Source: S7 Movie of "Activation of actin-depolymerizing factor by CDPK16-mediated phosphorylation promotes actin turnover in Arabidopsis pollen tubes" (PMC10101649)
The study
The authors ask how CDPK16 relates to ADF7 (actin-depolymerizing factor 7) and to actin turnover in Arabidopsis pollen, using mutant plants, live imaging of pollen tubes and tests with purified proteins.

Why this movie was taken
It is one of four matched in vitro conditions (actin alone, actin with CDPK16, actin with ADF7, actin with both); this is actin with 500 nM ADF7 and no kinase. There are no cells. Rabbit skeletal muscle actin, 50% labelled with Oregon Green 488, was assembled into filaments, injected at 150 nM into a flow chamber coated with NEM-myosin, and unbound filaments were washed away. ADF7 was then injected and imaging by TIRF microscopy, which shows only what lies close to the glass, began immediately. Single grey-scale panel; bright lines are actin filaments, and ADF7 itself is not labelled. White arrows were added by the authors. One frame every 3 s, printed clock 0 to 297 s. Scale bar 10 µm.

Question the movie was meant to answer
What, if anything, happens to individual actin filaments over about 5 min with ADF7 present without the kinase?

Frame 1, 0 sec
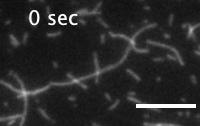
Purified actin filaments lie on glass, held by NEM-myosin, a chemically inactivated myosin that grips actin without walking along it. Each filament is a polar, two-stranded helix of subunits; those assembled in advance should have largely hydrolysed their ATP, leaving ADP-actin, the form that ADF/cofilins generally prefer. In other work, these proteins bind cooperatively, twist the helix, and promote breaks where decorated and bare segments meet (PMC7961102); they can also speed subunit loss from ends. In pollen tubes, such activity would help renew actin arrays and recycle monomers. The test here is whether 500 nM ADF7 alone does either: severing should open gaps within a filament, whereas end depolymerization should shorten it from its tips. Because unbound filaments were washed out, little regrowth is expected.

At the start, the actin is still largely intact. One filament runs without a visible gap for roughly 20 µm between two junctions, among many pieces about 1–3 µm long. It curves gently except for one sharp bend, about 30°, some 5 µm from the lower junction; that could be thermal bending, or a place where two filaments already meet. The brighter junctions are probably filaments overlapping, since no branching factor was added. The short pieces cannot be credited to ADF7, because handling and flow can also shear actin. ADF7 is unlabelled, so its binding must be inferred from what the filaments do next.

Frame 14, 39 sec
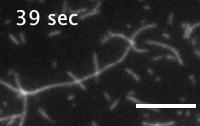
ADF7 has not yet visibly cut or shortened the actin: the filament of roughly 20 µm between the two junctions is still continuous at 39 s, and the curved filament beside the upper junction keeps its length. ADF7 could already be binding, since decoration is invisible here; severing probably has to wait for enough binding to create boundaries between decorated and bare actin.

What does change is mostly thermal motion on sparse myosin tethers. A short filament repeatedly swings through large angles without shortening, as expected if one NEM-myosin grips it, and the long filament loses one bend and forms another where it is free to flex. ADF/cofilins make actin more flexible in other work, but ordinary Brownian bending suffices here.

One piece about 2.5 µm long, near the upper junction, disappears between 0 and 6 s. Losing roughly 900 subunits from its ends that quickly is implausible, so it probably detached from the glass.

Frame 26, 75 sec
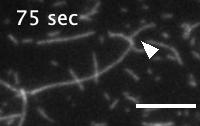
The long filament comes apart for the first time, briefly. At 48 s its two parts lie out of line about 5 µm from the lower junction, at the spot that was sharply bent at 0 s; by 51 s they again run as one smooth curve. Offset ends mean a real discontinuity. Either ADF7 has cut here already and myosin holds the pieces, or two filaments abut, as the early bend and the roughly 1.6-fold brighter stretch near the junction (probably overlapping filaments) suggest. Smooth continuity therefore does not prove that a filament is whole.

Beside the lower junction a notch also opens by 48 s and is a narrow dark gap at 75 s, and the short spur above loses its connection between 60 and 63 s. These could be cuts at a pinned crossing, or overlapping filaments sliding apart. The authors' arrow marks the upper junction, where I cannot yet resolve a clear gap.

The curved filament beside that junction keeps its far end fixed, so rapid end depolymerization is not evident. A new filament measures about 6 µm at 63 s, nearly 7 µm at 66 s and 9–9.5 µm at 69 s. Growth would need some 200 subunits per second, so it more likely settled onto the myosin from solution, all at once or as two pieces end to end.

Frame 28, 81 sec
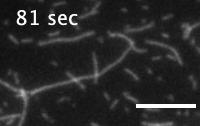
The actin breaks at the upper junction between 75 and 78 s. The arm leading up from this junction had met it in every frame so far; by 78 s its near end is free, and by 81 s that end lies about 2 µm clear of the junction, outside the left arm, while its far tip stays anchored. The arm keeps its length, about 5 µm, so the gap opens by severing and recoil rather than by subunits lost from an end. ADF7 is the likely cutter, perhaps helped by strain where filaments cross and bend. An overlapping end slipping off its neighbour is not excluded, but an end held for 75 s makes a chance contact less likely. Only the actin-alone condition can show how often such breaks happen without ADF7.

Across the junction, the left arm now runs smoothly into the short spur, with the long filament ending against them, so two filaments probably cross here and the break is in one of them.

The long filament remains continuous between the junctions, with the notch beside the lower one still open. Elsewhere, a tethered filament bows and straightens again within 6 s, which is thermal bending.

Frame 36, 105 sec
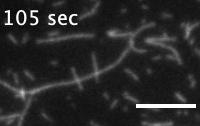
No new ADF7 cut is certain in this interval, but a second filament loses continuity at the upper junction. The free end of the upward arm swings back, touches the left arm by about 90 s and lines up with the long filament again by 102 s. Between 96 and 99 s the left arm's inner end lifts away from the spur and settles against the upward arm, while the spur stays hooked onto the long filament's tip. Both filaments crossing here now seem to have ends at the crossing. That fits cuts at a pinned, strained point, but overlapping filaments sliding apart fit as well, and a cut end can drift back into contact without rejoining.

At the lower junction the notch beside the long filament is no longer distinct, while the top of the descending arm shifts toward that filament, back and across again. My earlier reading of cuts there was too confident.

End depolymerization is not evident either, since the straight filament above the long one remains about 9 µm long.

A filament about 5 µm long beside the curved one is present by 102 s, far too fast for growth, so it probably landed. A piece of about 2 µm appears nearby at 90 s, touches the straight filament's end at 96 s and may be the one resting farther away by 102 s, so loose pieces are still in solution.

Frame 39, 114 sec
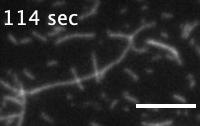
The straight filament above the long one loses its outer part between 111 and 114 s. It had held its length at about 9 to 9.5 µm; now about 6.5 µm remains, and a new piece of nearly 3 µm lies tilted beyond the fresh end. The two lengths add up to the original, so the filament came apart and the fragment swung away. End depolymerization would have to remove about 1,000 subunits in 3 s and leave no fragment. ADF7 may have cut a strained stretch, as the filament was flexing beforehand. But at 66 s, before its last stretch appeared, this filament was nearly 7 µm long and ended at the same place, so a short neighbour that had joined end to end by 69 s may simply have let go.

At the upper junction, the left and upward arms line up and overlap at 111 s, clear of the long filament and its spur, then touch them again by 114 s. Both arms therefore have free inner ends. Reversible contact cannot tell cut ends from abutting filaments; what favours a cut in the upward arm is that it never left the junction before 78 s.

The recently landed filament swings against the curved one, probably without bundling, since simple overlap would also brighten it.

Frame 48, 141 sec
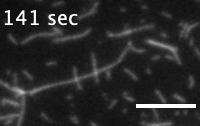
No new cut is secure over this interval, and the evidence for ADF7 severing at 111–114 s has weakened. A filament of about 6.5 µm lies beside the supposed fresh end by 120 s, too fast for growth, so it probably landed while the small pieces there moved away. By 132 s it meets the other 6.5 µm filament so closely that the pair looks like one, so the earlier 9 µm filament may also have been two in contact. Both then hold their lengths, which argues against rapid end depolymerization.

At the upper junction, the upward arm leaves the long filament at 135 s, returns by 138 s and leaves again by 141 s, each time lying along the left arm, brighter where they overlap. At 135 and 141 s a dark gap separates both arms from the long filament's tip, which stays hooked to the spur. The arms are now tethered filaments swinging thermally; their inner ends could be old cuts held nearby by myosin or ends that only ever touched. The long filament remains continuous.

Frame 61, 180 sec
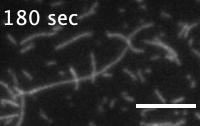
The actin still shows no secure new ADF7 cut; tethered filaments meet, part and meet again. The long filament stays continuous. Above it, two filaments join into an apparently single one at 147–150 s and later part; the nearer one swings clear but stays close to 6.5 µm. Abutting filaments can thus mimic both continuity and breakage, and the steady length argues against rapid loss from the ends.

At the upper junction, the left and upward arms touch the long filament's tip at 144 s, lie clear of it at 147 and 153 s and are back by 159 s. The upward arm is away again at 168 s, back by 171 s, away at 177 s and back at 180 s. Ends that keep returning to one point fit cuts made earlier at a crossing, with the remnants held nearby by myosin, as well as separate filaments. From about 174 s the left arm again runs smoothly into the spur, as it did before 96 s: its separate end has realigned, and may or may not have rejoined.

The recently landed filament and the curved one splay apart by 180 s, supporting overlap rather than bundling. A piece of about 2.5 µm newly present near the left filament, which is not visibly shorter, probably landed from solution.

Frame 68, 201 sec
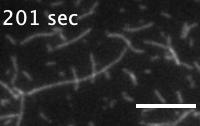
ADF7 still causes no certain new cut, but the upper junction's layout is now clearer. At 201 s the left arm runs smoothly into the short spur beyond the junction, as one bent filament with the long filament ending against it. This crossing filament was not always one: the left arm lay clear of the spur at 111–153 s, so its two ends have realigned and stayed together since about 174 s. The upward arm has left by 183 s, is back by 192 s, and leaves again between 198 and 201 s, keeping its length near 5 µm. When in contact, the upward arm lines up with the long filament, so those two may be halves of one filament cut at the crossing around 78 s, with myosin holding the remnants, although abutting neighbours would look alike.

The recently landed filament swings across the curved one. A piece of about 2 µm beyond their shared end by 198 s could be a cut fragment or a new arrival.

The left filament and the straight filament of about 6.5 µm barely change length, so rapid depolymerization from the ends remains unsupported.

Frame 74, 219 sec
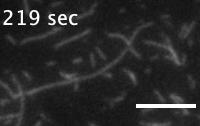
A filament crossing the long one comes apart here, among the better candidates for ADF7 severing. Nearly 5 µm long, it had crossed the long filament, nearest the upper junction, since 0 s and still spans it at 210 s; by 213 s only about 2.4 µm remains, clear of contact, and by 216–219 s two pieces of that size lie side by side, together the original length. That fits a cut near its middle, about 1.5 µm from the crossing, followed by release of the other half, though one piece may have landed.

At 216 s, just after the crossing filament lets go, the long filament is sharply kinked where that filament had lain, and by 219 s it is smooth again. A kink could be thermal bending or a weakened or broken point.

At the field edge, a filament of about 9 µm falls back to about 5 µm between 204 and 207 s. Its far part had only arrived around 177 s and now swings off intact, so a landed neighbour let go; this is not a cut.

At the upper junction, the upward arm returns by 213 s and by 219 s runs smoothly into the long filament, with the left arm and spur crossing it; realignment does not prove rejoining. The straight filament bends and straightens near 6.5 µm, so its ends are not rapidly depolymerizing.

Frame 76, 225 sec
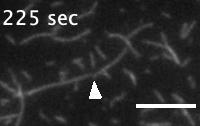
ADF7 has possibly begun to cut the long filament in mid-length, away from both junctions and at the site the authors' arrow marks. This is where the crossing filament lay until 210 s and where the long filament kinked at 216 s. It curves smoothly through this point at 219 and 222 s. By 225 s it is slightly dimmer there and changes direction abruptly, with a nearly straight part of about 12 µm meeting a bent one of about 7 µm. Losing the smooth curve a second time at one place fits a break that no longer transmits bending, with myosin holding both halves in place. No dark gap is resolved, so a sharp bend in intact actin is still possible; the halves separating would settle it. In other work, filaments that cannot untwist are severed much faster by cofilin (PMC10949937), so a pinned crossing would be a likely place.

At the upper junction, the upward arm now meets the crossing filament about 1–2 µm from the long filament's end. The two therefore have separate ends, as expected of an earlier cut or of neighbours that merely abutted.

The straight filament bows and touches its neighbour again without obvious shortening, while short pieces nearby shift and change contacts thermally.

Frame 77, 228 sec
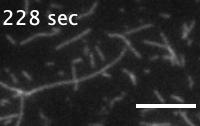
The long filament is a smooth, evenly bright curve again at 228 s through the spot that was dim and angled at 225 s. Thermal bending of intact actin explains that, but so could two cut ends drifting back into line, because this same filament realigned within 3 s of standing visibly apart at 48 s. Continuity here neither confirms nor rules out an ADF7 cut; only ends that are clearly offset or stay apart would decide.

The lower junction gives no new evidence of severing. The spur and descending arm ran through it as one filament at 225 s; by 228 s the spur is a separate piece of about 1.5–2 µm beyond a gap, and the long filament meets the left arm directly. The spur was already detached through much of the time since 63 s, so this is a contact lost again, not a fresh break.

The straight filament leaves its neighbour at about 6.5 µm, showing no rapid end loss. A hooked filament now crosses the long one where a stub lay before, probably by pieces swinging into contact rather than growing.

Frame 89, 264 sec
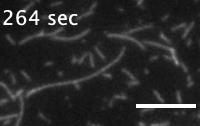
The long filament stays continuous along its length, and its ends now look free. At the upper junction, the crossing filament pivots away by 243 s while the long filament's tip hardly moves, leaving a gap through 264 s. The left arm and spur pivot together, as one stiff filament of about 6 µm, so the ends that parted at 96–99 s are now firmly in line and may have annealed. At the lower junction the contact keeps changing, open again at 264 s. With its upper tip exposed, the long filament keeps about 18–19 µm, so loss from its ends is slow at best.

The hooked filament breaks up by 231–234 s into a stub of about 1–1.5 µm and short pieces that then move independently. A filament had spanned the long one here since 0 s, so it too may have been cut, although the pieces had touched and parted before. A bright bent piece also becomes two by 252 s. Their combined length exceeds the original's, so overlapping filaments probably separated.

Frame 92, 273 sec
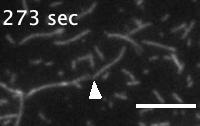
ADF7 has probably cut the long filament in mid-length. The filament is a smooth curve at 267 s, becomes wavy but still continuous at 270 s, and by 273 s is dim and interrupted where the authors' arrow points. The parts measure about 11 and 7 µm, adding up to the earlier 18–19 µm, so the break itself removed little actin. For about 3 µm, the longer part's new end is dim and blurred, as expected of a freed end fluctuating above the glass, while myosin holds the rest.

The gap lies at the spot that kinked at 216 s and dimmed at 225 s, within about 0.5 µm of where the first crossing filament lay until 210 s. One place failing repeatedly after its crossing partner came apart suggests damage at a pinned crossing, where actin is strained and its twist is held, or a weakened, partly decorated stretch. Two filaments abutting end to end beneath the crossing would also part at one place. Persistence of the gap is the next test.

The straight filament swings free by 267 s, still about 6–6.5 µm, so rapid end loss remains unsupported.

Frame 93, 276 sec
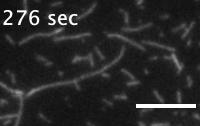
The long filament's gap does not persist: by 276 s the filament again runs as one continuous curve through the site of the apparent break, still about 18–19 µm long. This leaves the question open. The wavy, blurred stretch may only have flexed and lifted partly away from the glass between myosin tethers. Equally, cut halves may have drifted back into line, as the parts of this filament did near the lower junction between 48 and 51 s. Three disturbances at one spot, at 216, 225 and 273 s, argue for a standing weak point or a cut whose ends meet, and the authors' arrow suggests they saw a break here. Only ends clearly out of line would decide.

Nearby short pieces show how misleading contact can be: one, clear of its bent neighbour at 273 s, now touches it and looks joined. The upward arm swings clear of the crossing filament at about 5 µm, and the straight filament stays near 6–6.5 µm, so rapid end loss remains unsupported.

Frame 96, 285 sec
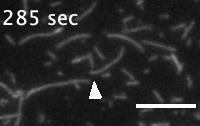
ADF7 has most likely severed the long filament in mid-length, the strongest case so far because by 285 s the two new ends no longer line up. The filament is still one continuous curve at 282 s. By 285 s its halves end side by side about 1.5 µm apart: the longer half has relaxed toward a straighter course, while the shorter one curls away. Flexing or brief lifting from the glass cannot explain that offset. The halves measure about 11 and 7 µm, again matching the original 18–19 µm, so the filament was cut rather than depolymerized.

The break falls at the site that kinked at 216 s and opened at 273 s, so the cut itself may be older than this frame: its myosin-held halves can realign between openings. It lies where the first crossing filament lay until 210 s. Two filaments abutting end to end remain possible, and actin alone must show the spontaneous breakage rate.

The straight filament swings and bends but keeps about 6 µm, so rapid end loss remains unsupported.

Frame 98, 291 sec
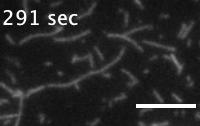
The two halves of the long filament come back together, probably in contact rather than repaired. Their ends, about 1.5 µm apart at 285 s, are roughly 0.9 µm apart at 288 s and form one apparently continuous curve by 291 s. The longer half does most of the moving: its free end bends toward the shorter half's nearly stationary end, as expected of thermal swinging beyond the last myosin tether. Actin ends can anneal in other work, but touching ends would look the same here. ADF7 severing remains the likely cause, but two abutting filaments also fit, and realignment cannot tell them apart.

Nearer the lower junction, a narrow notch now crosses the longer half. It lies at the place where the filament stood apart at 48 s and was sharply bent at 0 s, so that old discontinuity was never securely closed.

The restored filament still measures about 18–19 µm, so repeated separation has cost little actin. The straight filament reverses its bow yet stays near 6 µm, again giving no sign of rapid end loss.

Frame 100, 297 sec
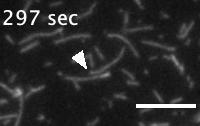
The long filament ends in three pieces, but the last separation is an old one reopening. Between 291 and 294 s the longer half parts near the lower junction, at the place that stood apart at 48 s and was kinked at 0 s. So this is not a fresh second cut: either ADF7 severed the filament here within the first 48 s, or two filaments had met end to end from the start. The freed middle piece, about 7.5 µm, slides lengthwise 2 to 3 µm by 294 s, then slightly farther by 297 s, until its end lies beside the other half over about 3 µm. The authors' arrow marks that mid-length end, not the gap near the junction. The crossing stub stays put, so it was a separate filament. Inactivated myosin cannot drive this slide; thermal motion or residual flow after a tether let go probably did.

The slide confirms that the mid-length halves had not annealed at 291 s, so that break is a real discontinuity and the better candidate for severing. The three pieces, about 3.5, 7.5 and 7 µm, still sum to 18–19 µm, so breakage cost little polymer.

The straight filament remains about 6 µm: over five minutes, this movie favours occasional severing over rapid end depolymerization.

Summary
Purified actin filaments, gripped by inactivated myosin, meet unlabelled ADF7. In other work, ADF/cofilins bind cooperatively, preferably to ADP-actin, and promote breaks near boundaries between decorated and bare stretches (PMC7961102, PMC10949937); ADF7 is described as a comparatively mild member (PMC9499291). The chamber isolates what ADF7 does to actin without the kinase or cellular partners.

The long filament, about 18–20 µm, stands visibly apart near the lower junction at 48 s and realigns by 51 s. At 75–78 s an arm that had held the upper junction since the start comes free. Thermal motion then makes tethered ends meet and part. A crossing filament comes apart at 210–213 s. Where it lay, the long filament kinks at 216 s, dims at 225 s, opens at 273 s and has offset ends by 285 s; by 291 s they touch again. At 291–294 s the 48 s site reopens, and the middle piece slides past its neighbour by 297 s. The pieces sum to roughly the original length, and other filaments barely shorten.

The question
With ADF7 and no kinase, actin filaments probably suffer occasional severing, while their ends shorten slowly at most. The best evidence is the mid-length break of the long filament (offset at 285 s, still separate at 294–297 s), with the arm freed at 75–78 s and the crossing filament that becomes two halves at 210–219 s. The break near the lower junction is weaker, since that site was kinked at 0 s. A neighbouring filament measures about 6.5 µm at 180–220 s and about 6 µm at 285–297 s, which argues against rapid end depolymerization.

In the matched actin-alone movie, I see no filament part and stay apart over 297 s, although one joint dims at times and a landed piece attaches end to end. This supports ADF7 as the cutter, but each condition is one field with few events. ADF7 is invisible, abutting filaments can mimic cuts, and this movie cannot show how CDPK16 changes ADF7 activity.

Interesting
1. The long filament fails within about 0.5 µm of where another filament crossed it until 210 s, and that filament breaks first. Pinning may matter: cofilin severs twist-constrained filaments far faster in other work (PMC10949937). A hidden abutment under the crossing is the alternative. Confidence is low to moderate. Comparing break positions with crossings across many fields, with labelled ADF7, would test it.

2. Separated ends realign smoothly and part again (48–51 s and 285–297 s), so continuity does not prove repair; confidence is high. At the upper junction, by contrast, two ends that parted at 96–99 s stay in line from about 174 s and pivot as one filament after 240 s, which could be annealing or lasting contact; confidence is low. Mixing two colours of filaments, with and without ADF7, would separate these.

3. The freed middle piece moves about 3 µm lengthwise between 291 and 297 s. Tether release with diffusion or residual flow is likely, but some incompletely inactivated myosin might contribute if ATP is present. Confidence in the cause is low. Tracking fragments without ATP, with flow stopped, or with biotin tethers instead of myosin would separate these explanations.

